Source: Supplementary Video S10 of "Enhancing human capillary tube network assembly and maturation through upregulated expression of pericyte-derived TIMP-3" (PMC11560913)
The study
The authors grow human umbilical vein endothelial cells, alone or with human brain vascular pericytes, in 3D type I collagen gels in serum-free medium with defined growth factors, and ask how pericyte TIMP-3, a metalloproteinase inhibitor, affects capillary tube assembly. The pericytes carry GFP and a TIMP-3 transgene that doxycycline switches on.

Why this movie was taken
It is the doxycycline-treated endothelial-pericyte co-culture; a companion movie shows the same co-culture without doxycycline. Single panel: brightfield (grey), in which the endothelial tubes are unlabelled, overlaid with fluorescence (green, GFP pericytes). 10x objective, one image every 15 min according to the methods. The legend gives 72-120 h of culture; the printed clock starts at 0 and reads about 21 h 15 min in the last usable frame, so the exact span covered is unsure. Scale bar 100 µm.

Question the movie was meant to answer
How do the pericytes and the endothelial tubes behave over this period when doxycycline is present?

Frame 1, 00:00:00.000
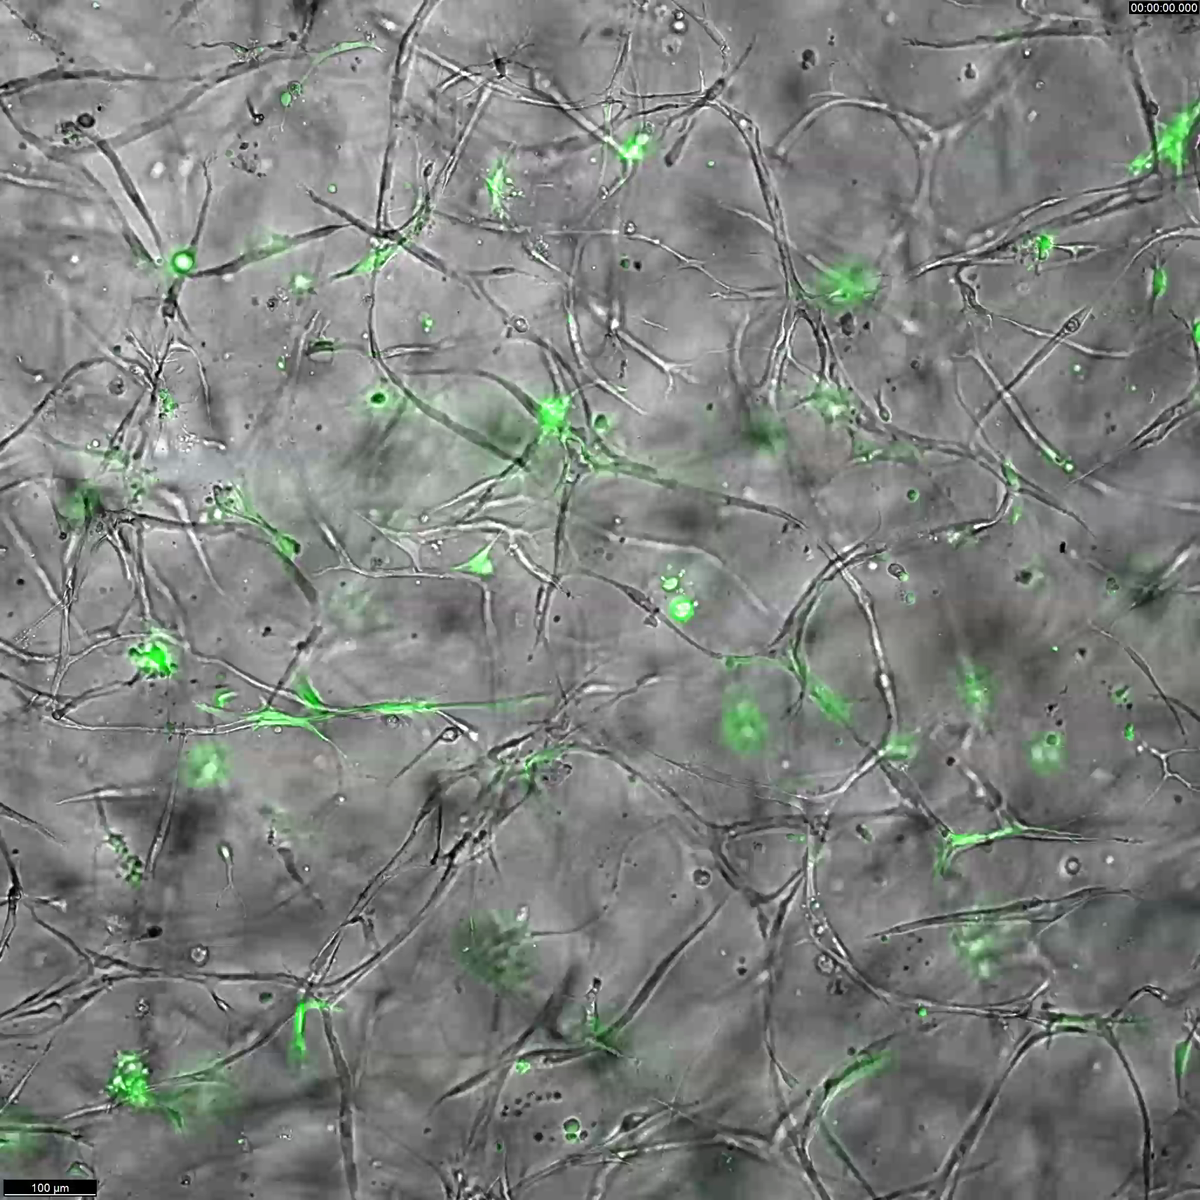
Endothelial cells in this gel have already assembled into a branched, multicellular network, and the pericytes are only partly associated with it. In related 3D cultures, endothelial cells use membrane-type metalloproteinases, especially MT1-MMP, to clear collagen. This opens lumens and leaves matrix tunnels in which pericytes migrate along the outer tube surface; endothelial PDGF-BB, PDGF-DD and endothelin-1 drive their invasion, while HB-EGF mainly supports their proliferation. Together the two cell types then deposit basement membrane, and the tubes stay narrow and elongate (PMC9441561).

TIMP-3 inhibits these proteases and some ADAMs, and it binds matrix. Doxycycline-induced TIMP-3 from pericytes could therefore restrain tunnelling, widening and pericyte recruitment, or protect tubes from proteolytic regression. GFP marks the pericytes; it does not report TIMP-3 level.

At this start, the endothelial structures are mostly slender, roughly 10-15 µm across, with junctions and many tapering, apparently blind ends. Some paired edges suggest lumens, but brightfield cannot separate open tubes from solid cords everywhere. Several pericytes stretch along endothelial branches, including a long process-bearing group, and others sit at branch points. Many remain compact, rounded or broken into bright clumps, some probably stressed or dying, although defocus blurs others. Whether the pericytes will spread and migrate, and the tubes extend, widen or retract, cannot be judged from one frame.

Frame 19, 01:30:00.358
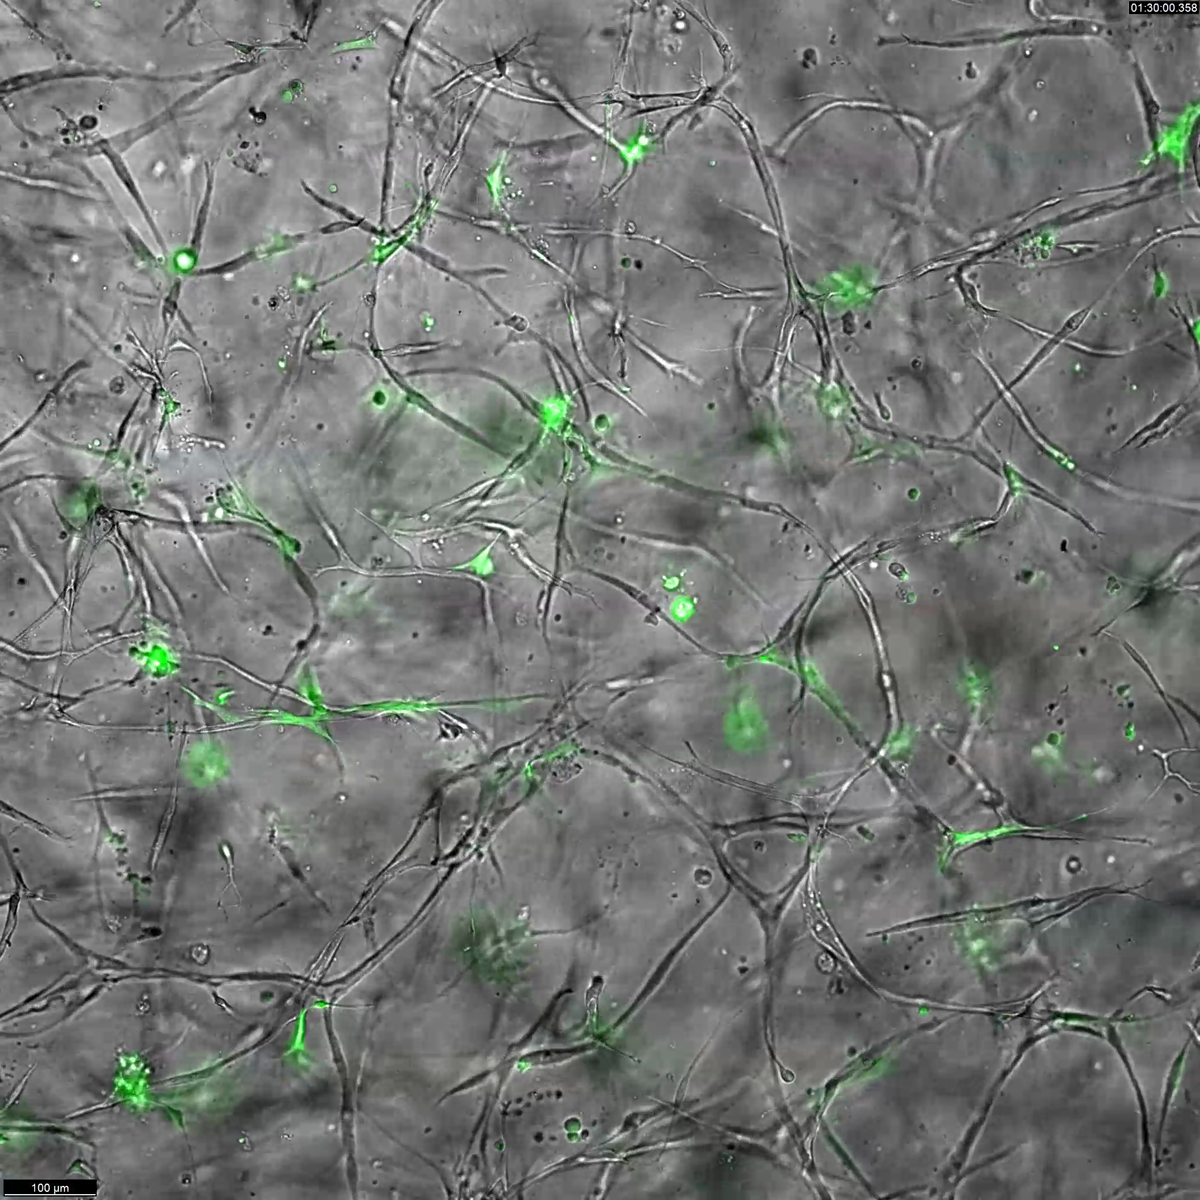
The endothelial network holds its architecture over these 90 minutes while cells remodel locally. Main branches and junctions persist without clear general widening or regression. A few free ends advance by roughly 10-25 µm, including the forked sprout above the central pericyte cluster, so endothelial invasion probably continues despite doxycycline. Focus shifts make smaller changes uncertain.

Pericytes are motile but mostly reposition rather than travel far. One beside the looping tube right of centre brightens and stretches along the endothelial wall. Another, at the upper-left junction, draws in its trailing process as its body shifts toward the branch point. Such elongation and rear retraction fit contractile, adhesion-guided movement along the tube surface, although contact cannot be proven in this projection.

Many rounded pericytes stay put, and some clumped ones fade or fragment, consistent with poor health or defocus. Whether TIMP-3 limits their recruitment cannot be judged without the untreated comparison.

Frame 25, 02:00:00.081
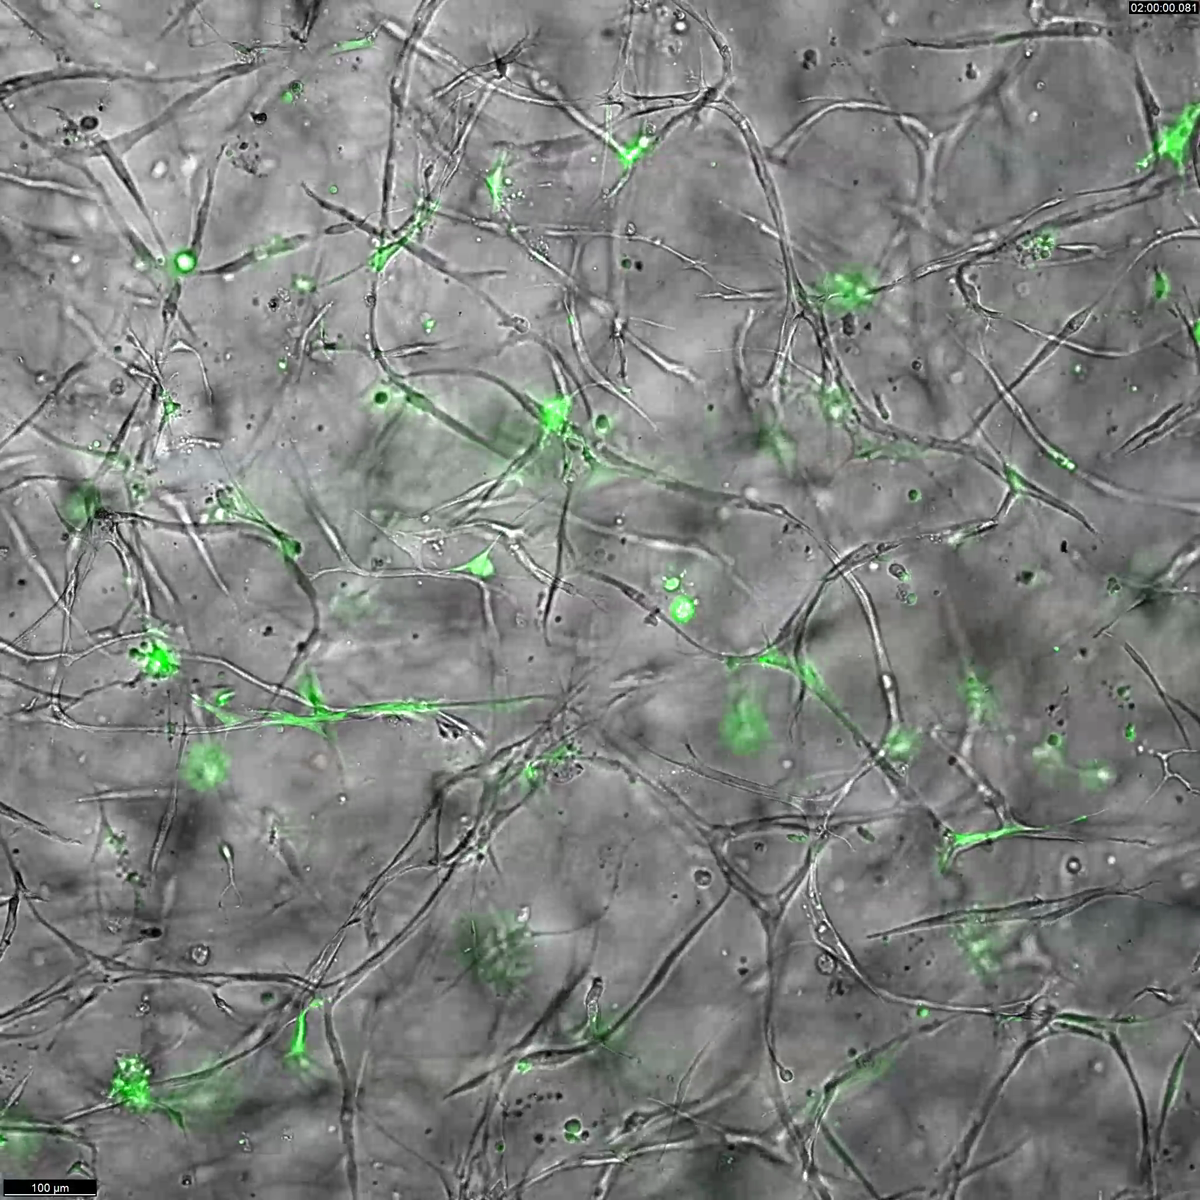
The endothelial network is essentially stable over this half hour. Its main branches and junctions hold, with no convincing new fusion, widening or retraction. Sprout tips move too little to separate growth from focus drift, so any continued invasion is slow on this timescale.

Near tubes, the pericytes mainly adjust their shape. In the long process-bearing group, the body gathers more tightly along the endothelial strand and its downward side projection becomes less distinct. The pericyte at the upper-central junction also draws into a more oblique, elongated form along its branch. Both changes fit actomyosin contraction and process retraction while adhesions hold the cell near the tube, probably refining its position rather than recruiting it from afar.

Near the right edge, a pericyte below the focal plane does move: its signal dims at the original body and collects at the far end of a thin process, some 55 µm away. This fits body flow into a leading process within the gel, although some of the brightening could come from movement in depth. The compact and blebbed pericytes by the central tube remain rounded, so they show no recovery or spreading. None of this isolates an effect of TIMP-3.

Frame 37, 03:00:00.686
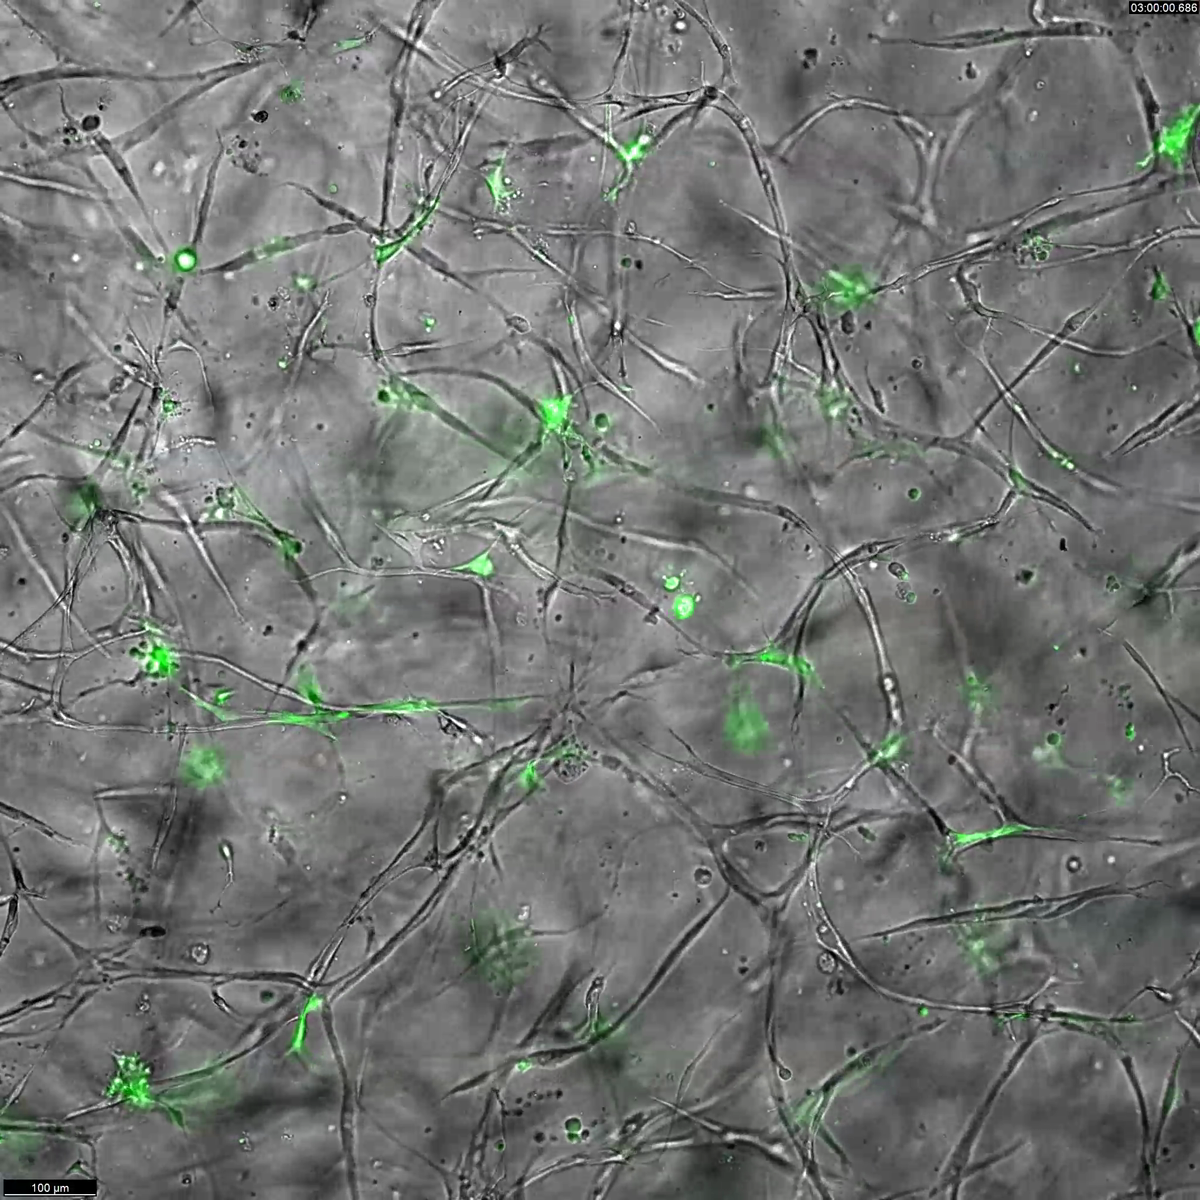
Pericytes are now changing shape faster than the tubes they sit on, and they do so in both directions. The pericyte on the branch right of centre withdraws the long process it had along the descending strand, gathering toward the junction, while the strand persists. That fits loss of front adhesion and actomyosin contraction, without dismantling the tube.

The upper-central junction pericyte does the opposite. From its compact body it sends a process roughly 45 µm down the adjoining side branch, filling it progressively over the hour, which fits actin-driven protrusion along an existing endothelial surface. Near the right edge, the signal patch of the out-of-focus pericyte moves about 30 µm farther from its original body, so this cell is migrating through the gel. The rounded, blebbed pair by the central tube still shows no recovery.

The endothelial network keeps its main branches and calibre. A free sprout left of centre appears to lengthen by perhaps 20-30 µm, so some collagen invasion probably continues with doxycycline present. Pericytes near tubes therefore remain contractile and adhesive, and at least one away from them is motile, although no arrival at a tube is seen.

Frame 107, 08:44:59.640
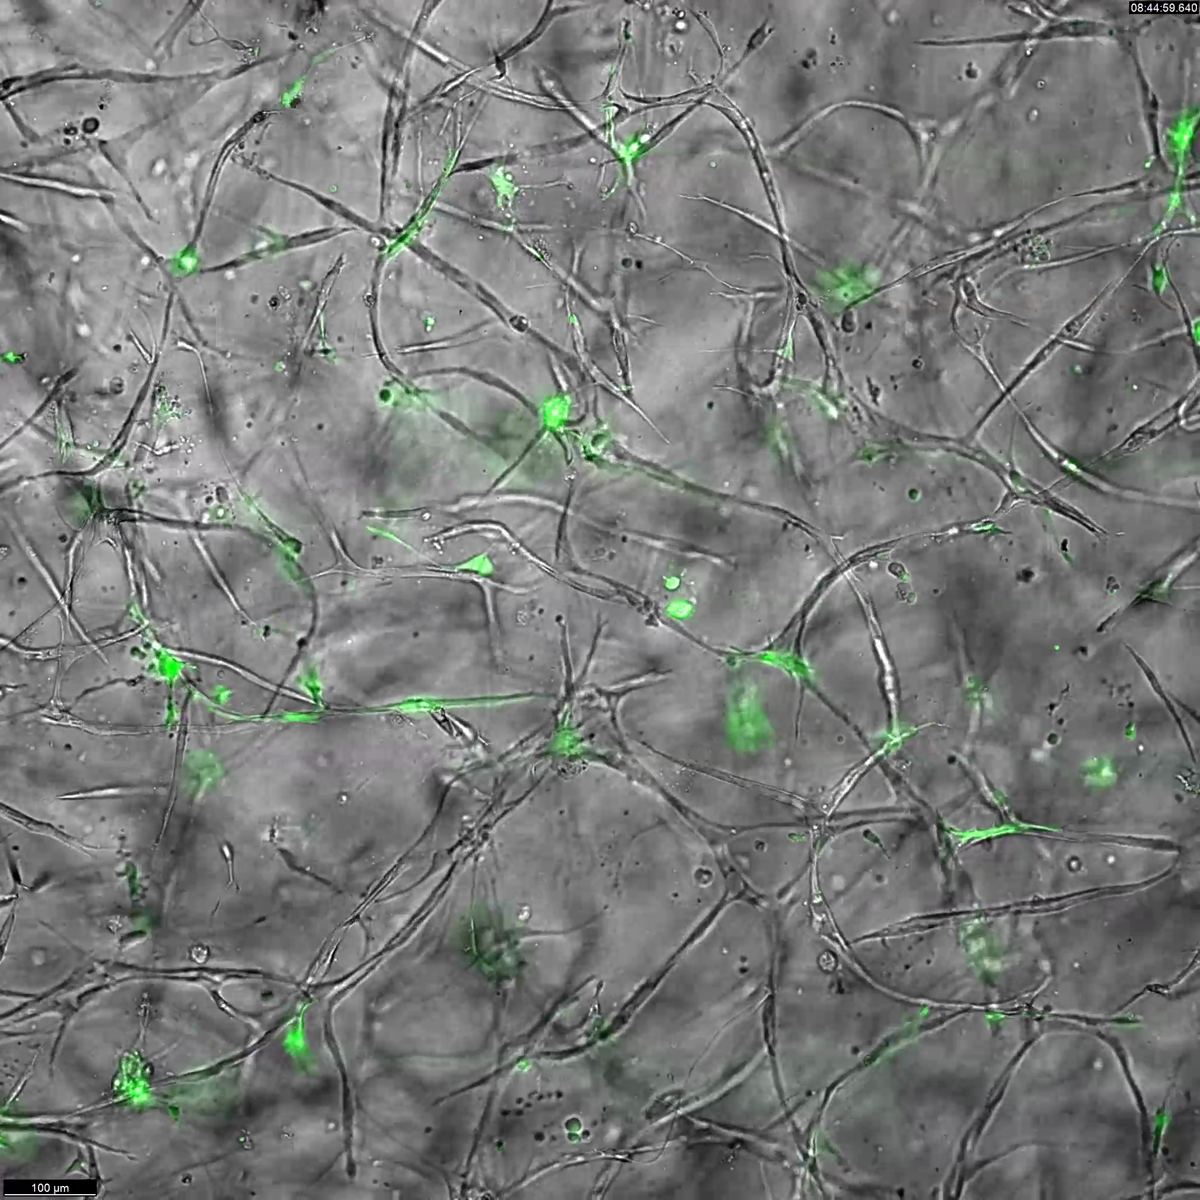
Over nearly six hours, pericytes spread and relocate along the endothelial network, so doxycycline has not arrested them. Beside the central hub, a pericyte travels roughly 40 µm along the cord and spreads over the junction. At the lower-left branch point, another shifts its body outward while keeping a thin attachment to the tube. The cell at the upper-right edge extends a long process toward a neighbouring strand. Such movement could use existing surfaces and matrix tunnels, needing little new proteolysis.

Some apparently unhealthy pericytes were probably viable: the rounded cell at the far upper-left junction becomes angular, and the clumped cell left of the long-process group gains a downward extension. One of the blebbed central pair also flattens, revising the earlier reading of no recovery.

Endothelial sprouts lengthen by tens of micrometres in the upper left. Toward the lower right, two strands now seem joined in a hairpin, possibly by anastomosis, although overlap in depth remains possible. Tubes stay narrow without broad regression; TIMP-3's contribution remains unresolved.

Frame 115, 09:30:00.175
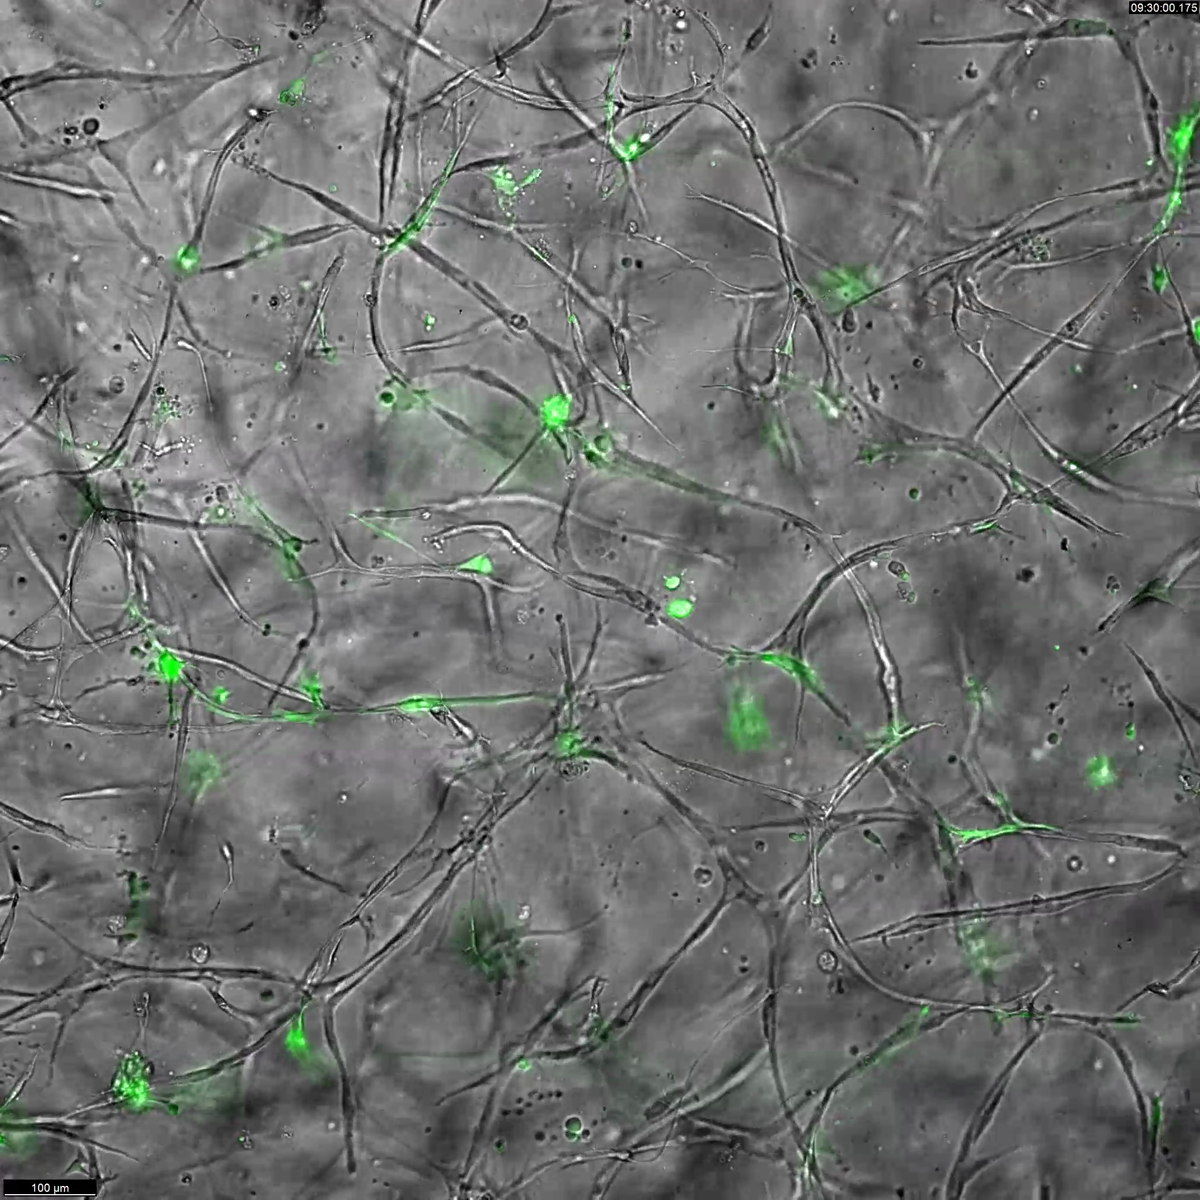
Over these 45 minutes the endothelial network keeps its branches, junctions and narrow calibre, while pericytes remodel their processes much faster than they move their bodies. The slender pericyte process near the blind tubes left of centre thins and reaches about 10-20 µm farther, bringing its tip close to an endothelial sprout end. This is probably actin-driven protrusion sampling the gel or a matrix tunnel, possibly toward endothelial PDGF-BB, though it does not prove contact. The upper-central clumped pericyte also sends a fan-shaped process sideways, which fits adhesion and protrusion by a living cell.

The lower cell of the central rounded pair stays a flattened oval, about 30 by 22 µm, without spreading further, so it has neither recovered nor collapsed.

At least one right-hand sprout appears to advance by roughly 10-20 µm, so slow endothelial invasion probably persists. The possible hairpin anastomosis remains unconfirmed. Without the untreated co-culture, neither the tubes' stability nor the pericytes' limited travel can be credited to TIMP-3.

